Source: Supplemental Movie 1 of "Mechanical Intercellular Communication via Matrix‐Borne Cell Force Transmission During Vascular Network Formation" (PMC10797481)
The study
The authors grow human umbilical vein endothelial cells on suspended matrices of synthetic electrospun fibres (dextran methacrylate carrying the adhesive peptide RGD), whose stiffness can be set, to study how the matrix affects the way cells interact and assemble.

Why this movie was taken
It follows many cells scattered at random (250 cells per mm²) on a low stiffness (0.724 kPa) and a high stiffness (19.7 kPa) matrix. Cyan is LifeAct-GFP, which labels F-actin; magenta is the rhodamine-labelled fibres; yellow is most likely the Hoechst-labelled nuclei (the movie's caption does not name it). Images are confocal projections taken every 10 min for 12 h from just after seeding; the printed clock reads hours:minutes. Scale bar 100 µm. One field fills the view at a time; the two matrices probably play one after the other, low stiffness first, with the clock restarting, but this order is not confirmed.

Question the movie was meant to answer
How do the cells and the fibres behave over 12 h, and does this depend on matrix stiffness?

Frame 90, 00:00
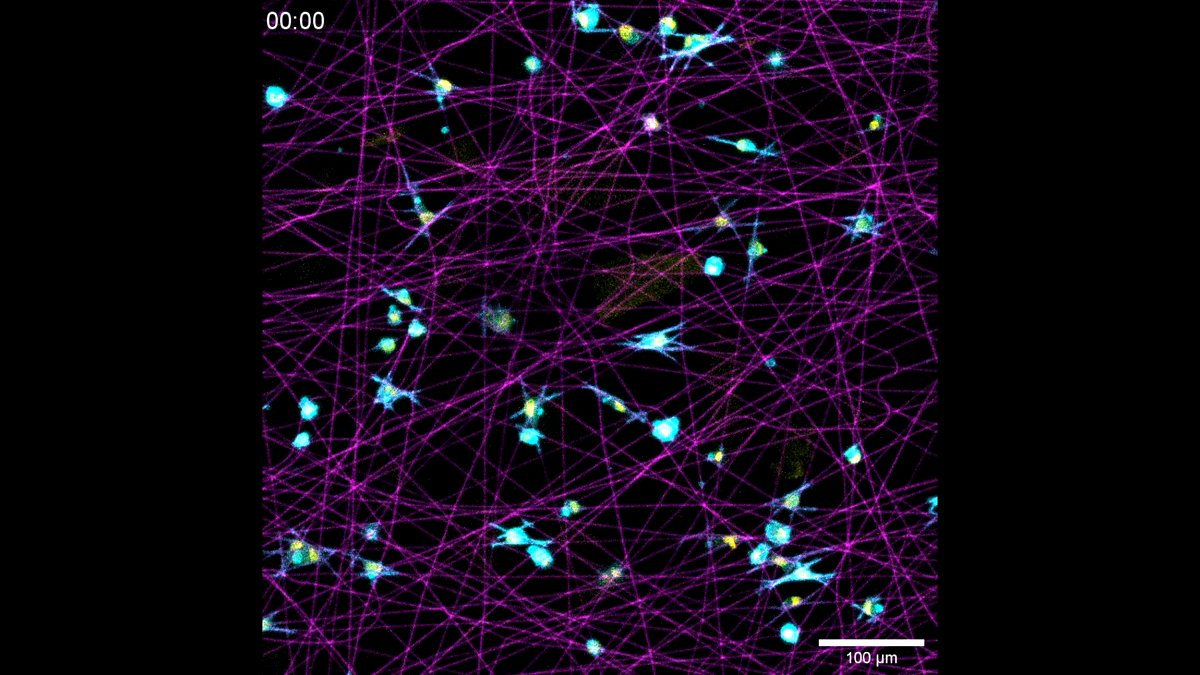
Endothelial cells, which line blood vessels and can assemble into networks, have just landed on a suspended mesh that offers adhesion only along its fibres. Their integrins bind the RGD peptide on the dextran, and the actin linked to those adhesions lets each cell extend and, with myosin, pull. A soft fibre should bend and be drawn in under that pull, whereas a stiff one should resist. On earlier versions of these fibres, such pulling gathered fibres beneath cells as networks formed, stiffer fibres reduced both, and blocking myosin prevented both (PMC6327038). The experiment asks whether stiffness decides if this happens here; this sequence is labelled low stiffness.

The cells are in early, uneven attachment. Many are still compact and round with dense LifeAct signal, while others have already sent out thin, F-actin-rich spikes in several directions. A few are stretched between two opposite ends, as expected when protrusions must follow fibres across open gaps. Most cells sit alone or in loose groups of two to four, probably placed together by seeding, and no multicellular network exists yet. The fibres mostly run straight past the cells, with a few slack curves and no obvious gathering around cell bodies, so strong matrix remodelling has not yet become visible.

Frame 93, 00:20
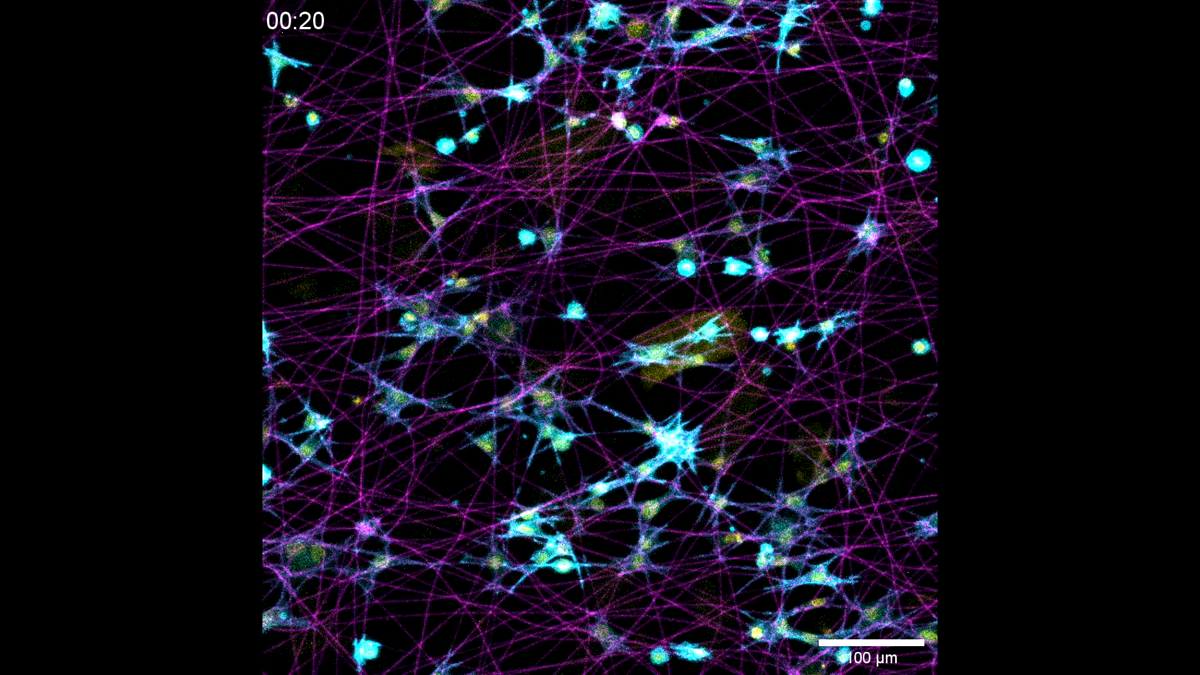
The endothelial cells are spreading and beginning to pull the matrix in, so attachment and remodelling now overlap. Several rounded cells have become stars of F-actin-rich spikes. The brightest, near the centre of the mesh, spread mostly in the first ten minutes and by 00:20 is continuous with a chain of cells lying along a fibre bundle that was largely bare at the start. Cell numbers also rise, far too fast for division, so more cells are probably still settling onto the mesh.

Around spread cells, rhodamine signal gathers at cell bodies, fibres curve or converge on them, and rounded cleared gaps open between neighbours, most clearly by 00:20. Myosin-driven pulling through RGD-bound integrins is the likely cause, and such easy bending fits a soft matrix. Actin-rich strands now link many cells into loose clusters, but these could be protrusions sharing a fibre rather than true cell–cell junctions.

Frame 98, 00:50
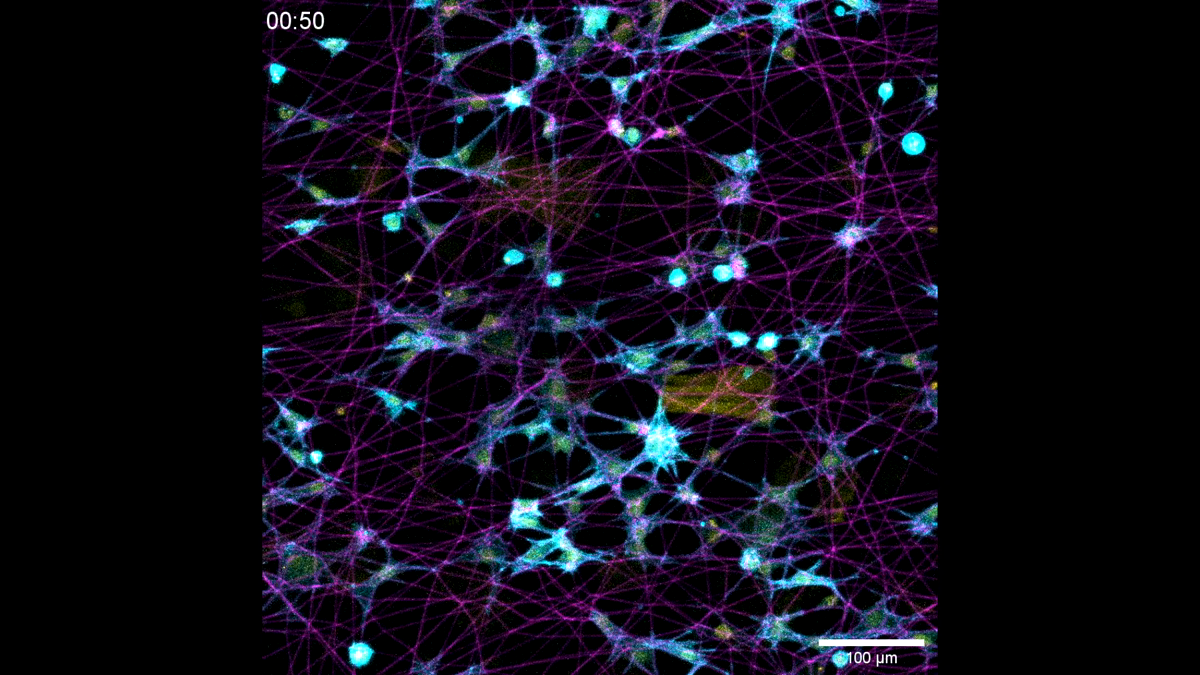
The cells are now pulling collectively, so tension in the soft mesh is moving cells as well as fibres. Fibres and cells on one side of the field drift inward together by roughly 15-20 µm, while much of the opposite side barely moves or edges toward them. Several still-round cells travel about as far, and in the same direction, as the fibres beside them. Since rounded cells can hardly crawl, the contracting mesh is probably carrying them; a shift of the whole stage would not make the two sides differ.

Contraction shows locally too. Two stretched neighbours shorten into a compact pair with rhodamine concentrated on one, and the bright star-shaped cell keeps a dense F-actin body while long, straight extensions anchor it. Chains of cells now frame smoother, rounder openings, as expected when fibres and actin-rich strands around a gap are under tension. Meanwhile, a compact cell flattens into a spiky one within ten minutes, and newly spread cells join the upper cluster, so recruitment continues. Several cells stay round, perhaps poorly attached. LifeAct alone still cannot establish true junctions.

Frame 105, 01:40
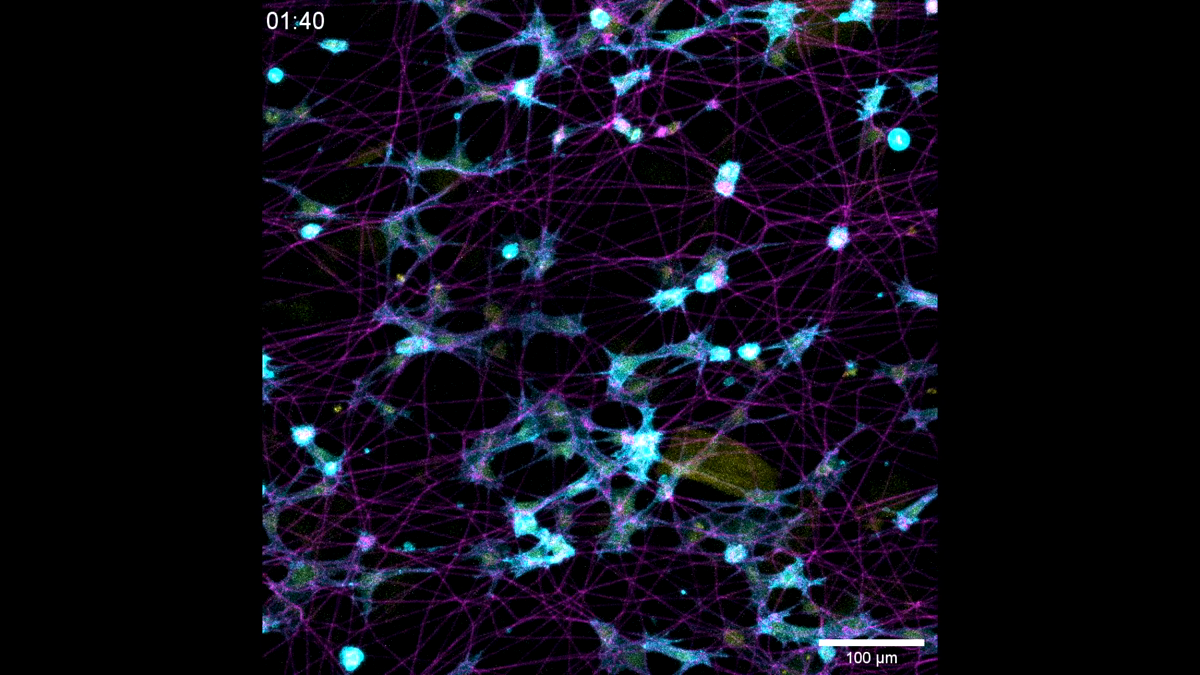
The cells are drawing the soft mesh into denser assemblies, and contraction now competes with spreading. The bright star-shaped cell has moved about 20 µm toward the chains beside it, while its upper arm thickens and helps frame a small opening. Neighbouring cells pack into thicker, F-actin-rich strands. Cells on the far side, including a still-round one, continue drifting the same way, which supports transport by the contracting matrix.

Elsewhere, the stretched pair has shortened into one tight two-lobed body, and an isolated star has lost most of its spikes and become compact. Both hold concentrated rhodamine, and fibres radiate from the former star, so these cells probably reeled in fibres that offered too little resistance to keep them spread; rounding from cell stress is possible.

Some round cells were merely late rather than poorly attached: one near the middle flattened into a spiky shape by 01:10–01:20, and another, toward the upper edge, first elongated and then spread. True junctions remain unproven.

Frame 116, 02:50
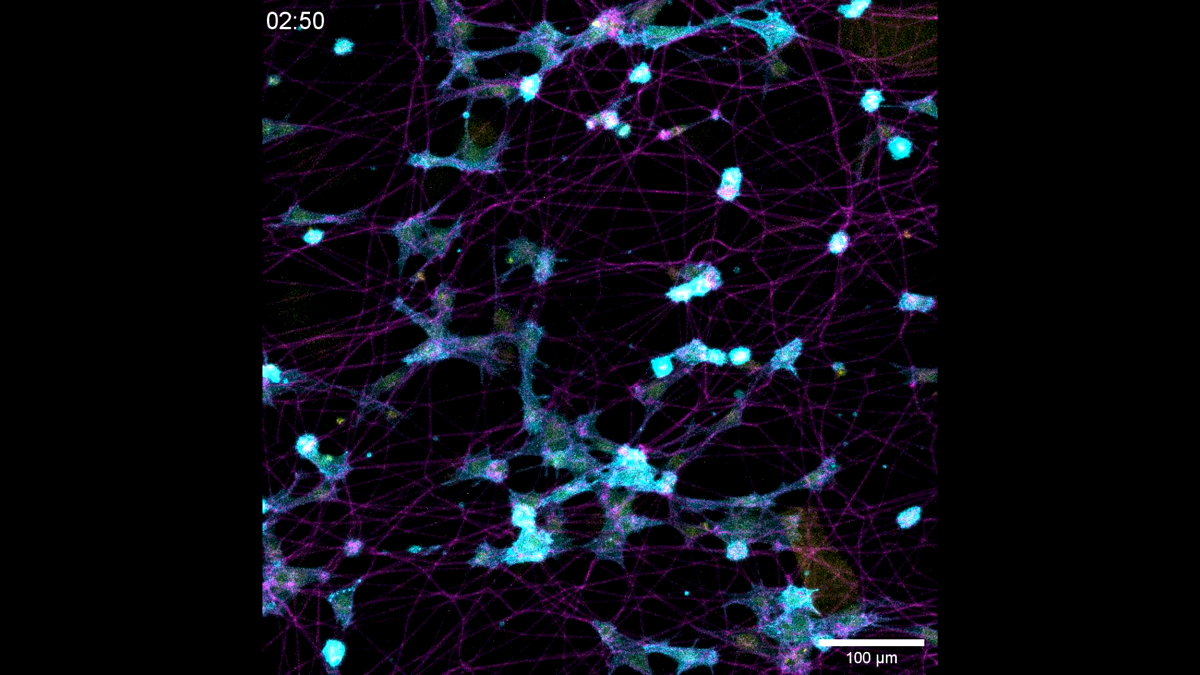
The cells are trading spread shapes and delicate links for fewer, denser assemblies, so contraction now outweighs spreading. The bright star-shaped cell still has a long upper arm at 02:00, but by 02:20 the arm is gone, its small opening has collapsed and the cell is a compact mass gripping a fan of converging fibres. Over the same twenty minutes the end cell of the chain above rounds up, as if released tension or fibre recoil let both shorten. The ring beside the star also breaks, leaving a separate rhodamine-rich cell.

Contraction joins cells too. A neighbouring cell turns toward this cluster by 02:00 and becomes a thick F-actin-rich bridge between two groups, while a loose pair packs into one body. Elsewhere an actin-rich link between spread cells is lost, and several isolated spiky cells round up. The earlier compacted pair and former star have not re-spread, probably because the gathered soft fibres give little resistance; poor viability remains possible.

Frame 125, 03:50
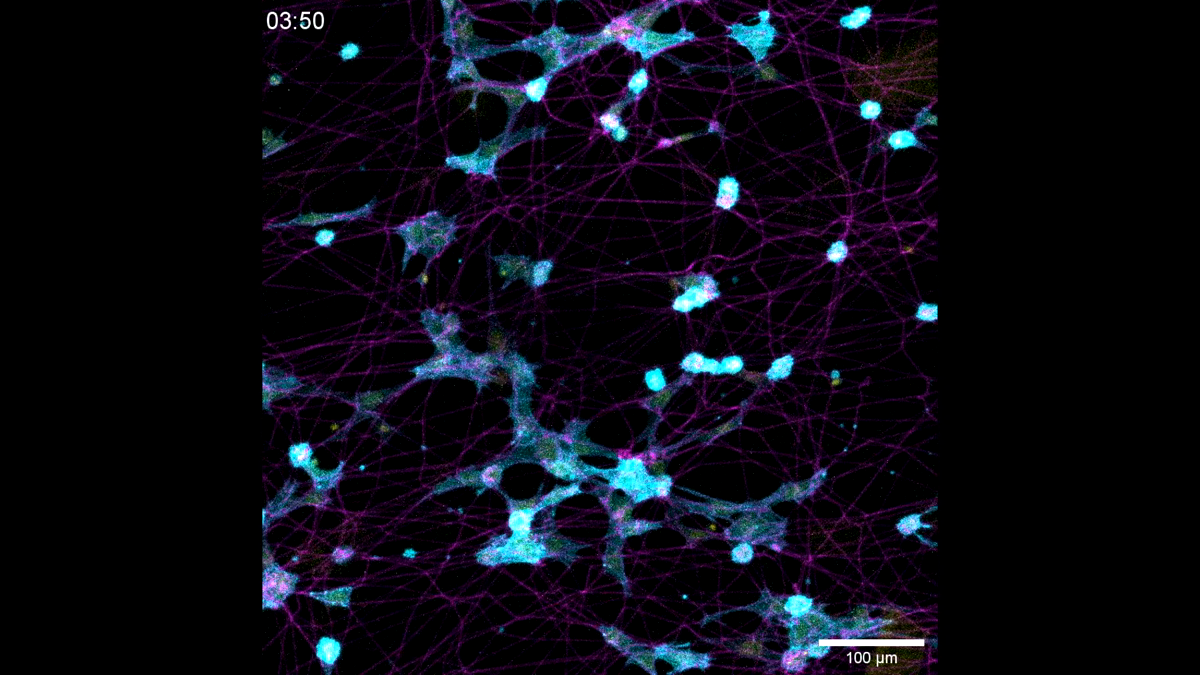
The soft mesh's main cell cluster is consolidating into a cord-like network, while weaker links fail under tension. The rhodamine-rich cell left when the ring beside the bright former star broke stretches back to the cluster, and by about 03:20-03:30 its F-actin-rich arms again frame a rounded opening, so ring loss was reversible. The chain above becomes a thicker, smoother cord, and dense rhodamine builds up against the former star from about 03:10, consistent with continued fibre reeling.

A cell near the upper edge pulls in its outer end and reaches toward the chain above, framing another opening. Nearby, a long tether between spread cells persists until 03:40 but is gone by 03:50, with both ends shortened, so it probably detached or snapped under load.

Rounding still spreads: the star-like cells in the short row beyond the cluster become compact. Yet one compact cell near the far edge sends out new spikes by 03:40-03:50, so compaction need not mean death.

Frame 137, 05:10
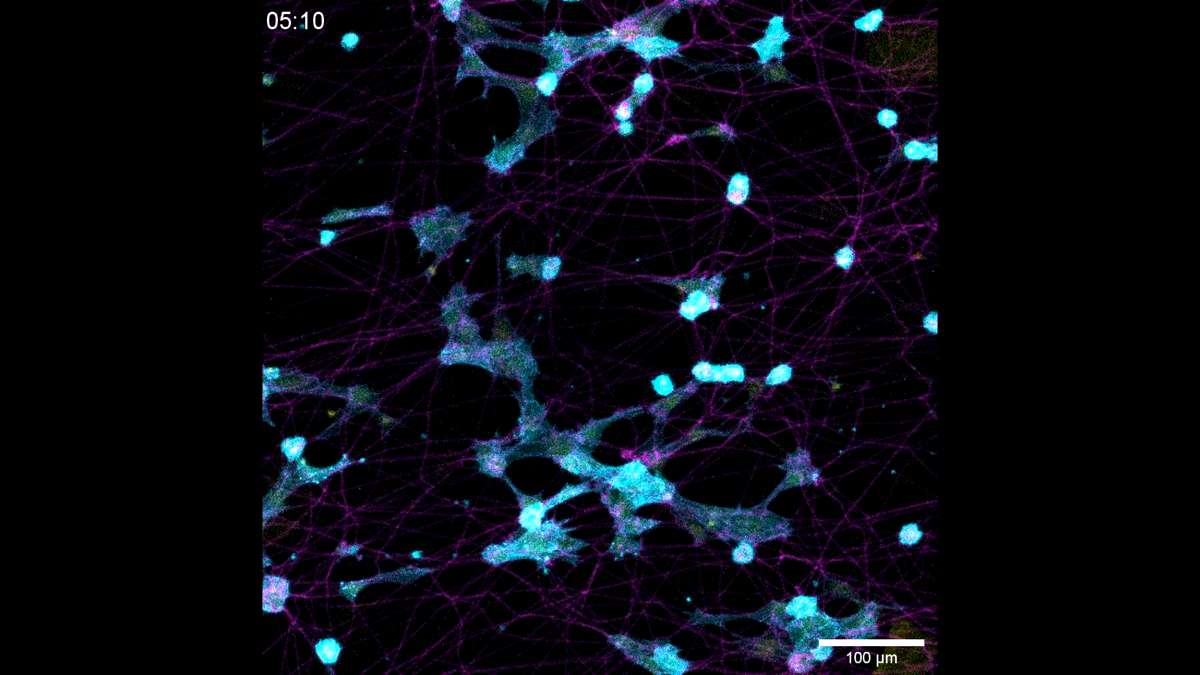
The endothelial cells are still remodelling the network, releasing free arms while making new links. Beside the bright former star, one cluster cell extends an arm from about 04:30 until, by 05:10, it is continuous with the strand leading to the short row, enclosing a new opening. The neighbouring cell on the cluster's outer side pulls in its tail and gains a thin arm that helps frame the adjacent ring. Another outward tail is gone by 04:20, while the cord above narrows as its upper cells bunch together, probably because tension and actin are shifting toward shared supports.

Traction is not only collective: an isolated elongated cell withdraws its rear by 05:00 while its front advances, as in fibre-guided migration, and a small triangular cell stretches to roughly 90 µm.

The far-edge cell's new spikes vanish by 04:20, so its recovery was brief. Compact cells in the row stay rounded, and true junctions remain untested.

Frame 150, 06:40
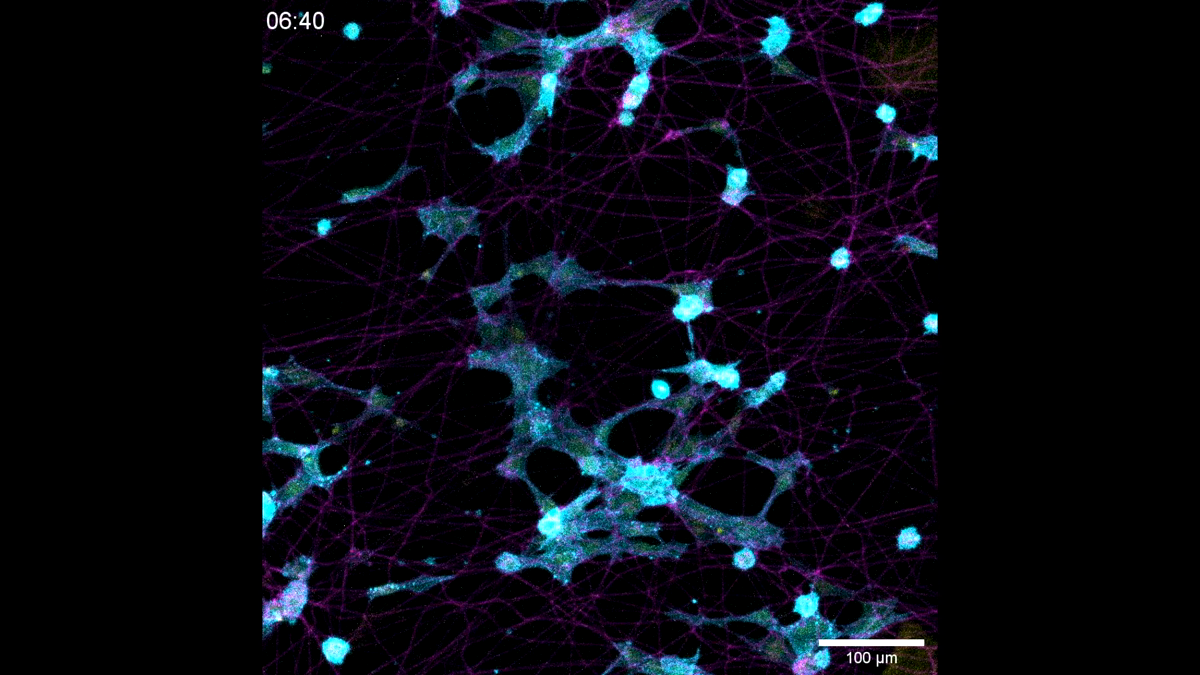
The endothelial cells are now joining separate groups into a larger network, so spreading and linking outweigh contraction. A small two-lobed group beside the upper chain spreads and joins it by 05:40-05:50, then connects by about 06:20 along a thin strand to a previously separate cell. That cell also extends a thin, F-actin-rich process, visible by 06:10, that reaches the compact row at about 06:20, nearly enclosing a wide opening.

By 06:40 cells in that row have sprouted spikes or elongated, showing that their compaction was reversible and weakening the poor-viability explanation for them. A tensioned tether may restore the resistance needed for spreading, but a row cell it does not touch also elongates, and the neighbouring round cell does not respond.

Spiky protrusions fill the cord's narrow neck by 06:10, while cells below the former star join through parallel strands, probably sharing load across more supports. The dense rhodamine beside the star becomes less distinct, perhaps covered by cells or redistributed.

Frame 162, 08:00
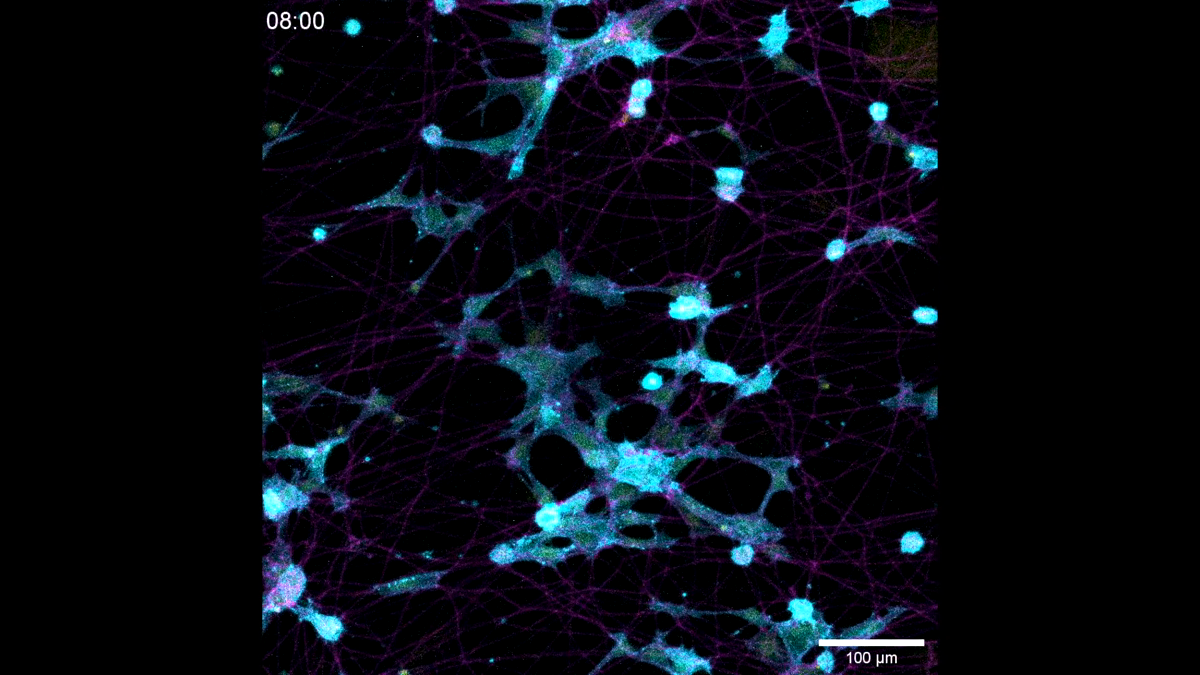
The endothelial cells are still extending the network, replacing fragile links with broader ones. The thin tether to the short row is gone by 06:50, yet a row cell immediately sends up F-actin-rich spikes and a thicker arm bridges the gap by 07:20. Its row stays spread meanwhile, which weakens my suggestion that tension through the tether was needed. The elongated neighbour joins the row by about 07:30, but the adjacent round cell still does not respond.

Recruitment continues elsewhere: beside the rhodamine-rich group, a cell that had stayed compact for about seven hours since landing bursts into spikes by 07:30, becomes a star, and by 08:00 stretches to that group, so even long delay in spreading need not mean a failing cell. Cells below the former star spread across some gaps between their strands.

Losses continue too. The ring at the upper edge opens on its outer side, its end cell rounding up by 08:00, and the nearby two-lobed body separates from its cluster. The main cluster shifts little, suggesting traction is now more nearly balanced by its anchors.

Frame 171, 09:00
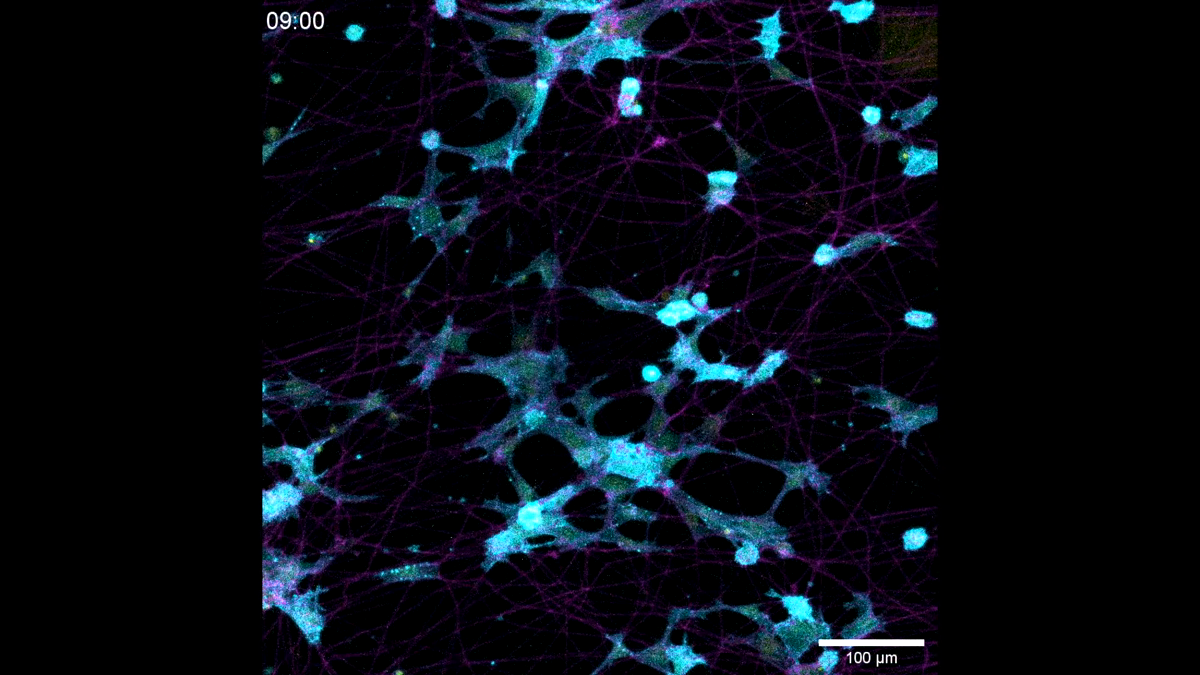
The endothelial cells are breaking up one large loop while building smaller links elsewhere, so the network has not settled. The long arc joining the upper chain to the short row separates on both sides of its middle cell by about 08:20-08:30. The gap toward the row opens between the two cells of the former two-lobed group: one is left isolated, while the other stays joined to the row-side cell and narrows into a tail-like arm. Having broadened, these connections were still not durable. Opposing contraction probably pulled them apart, though adhesion loss or migration could do so too. The main cluster holds its form, consistent with load shared among many anchors.

New links form meanwhile. By 09:00 a spiky group extends a process to the still-round cell at the end of the upper-edge ring, and cells near the lower edge bend together around a new opening.

The rhodamine-rich mass at the field's edge flattens, and its rounded neighbour spreads by 08:20, so gathered fibres do not lock cells into compaction. The row's bright neighbour spreads, then contracts by 09:00; the adjacent round cell remains unresponsive.

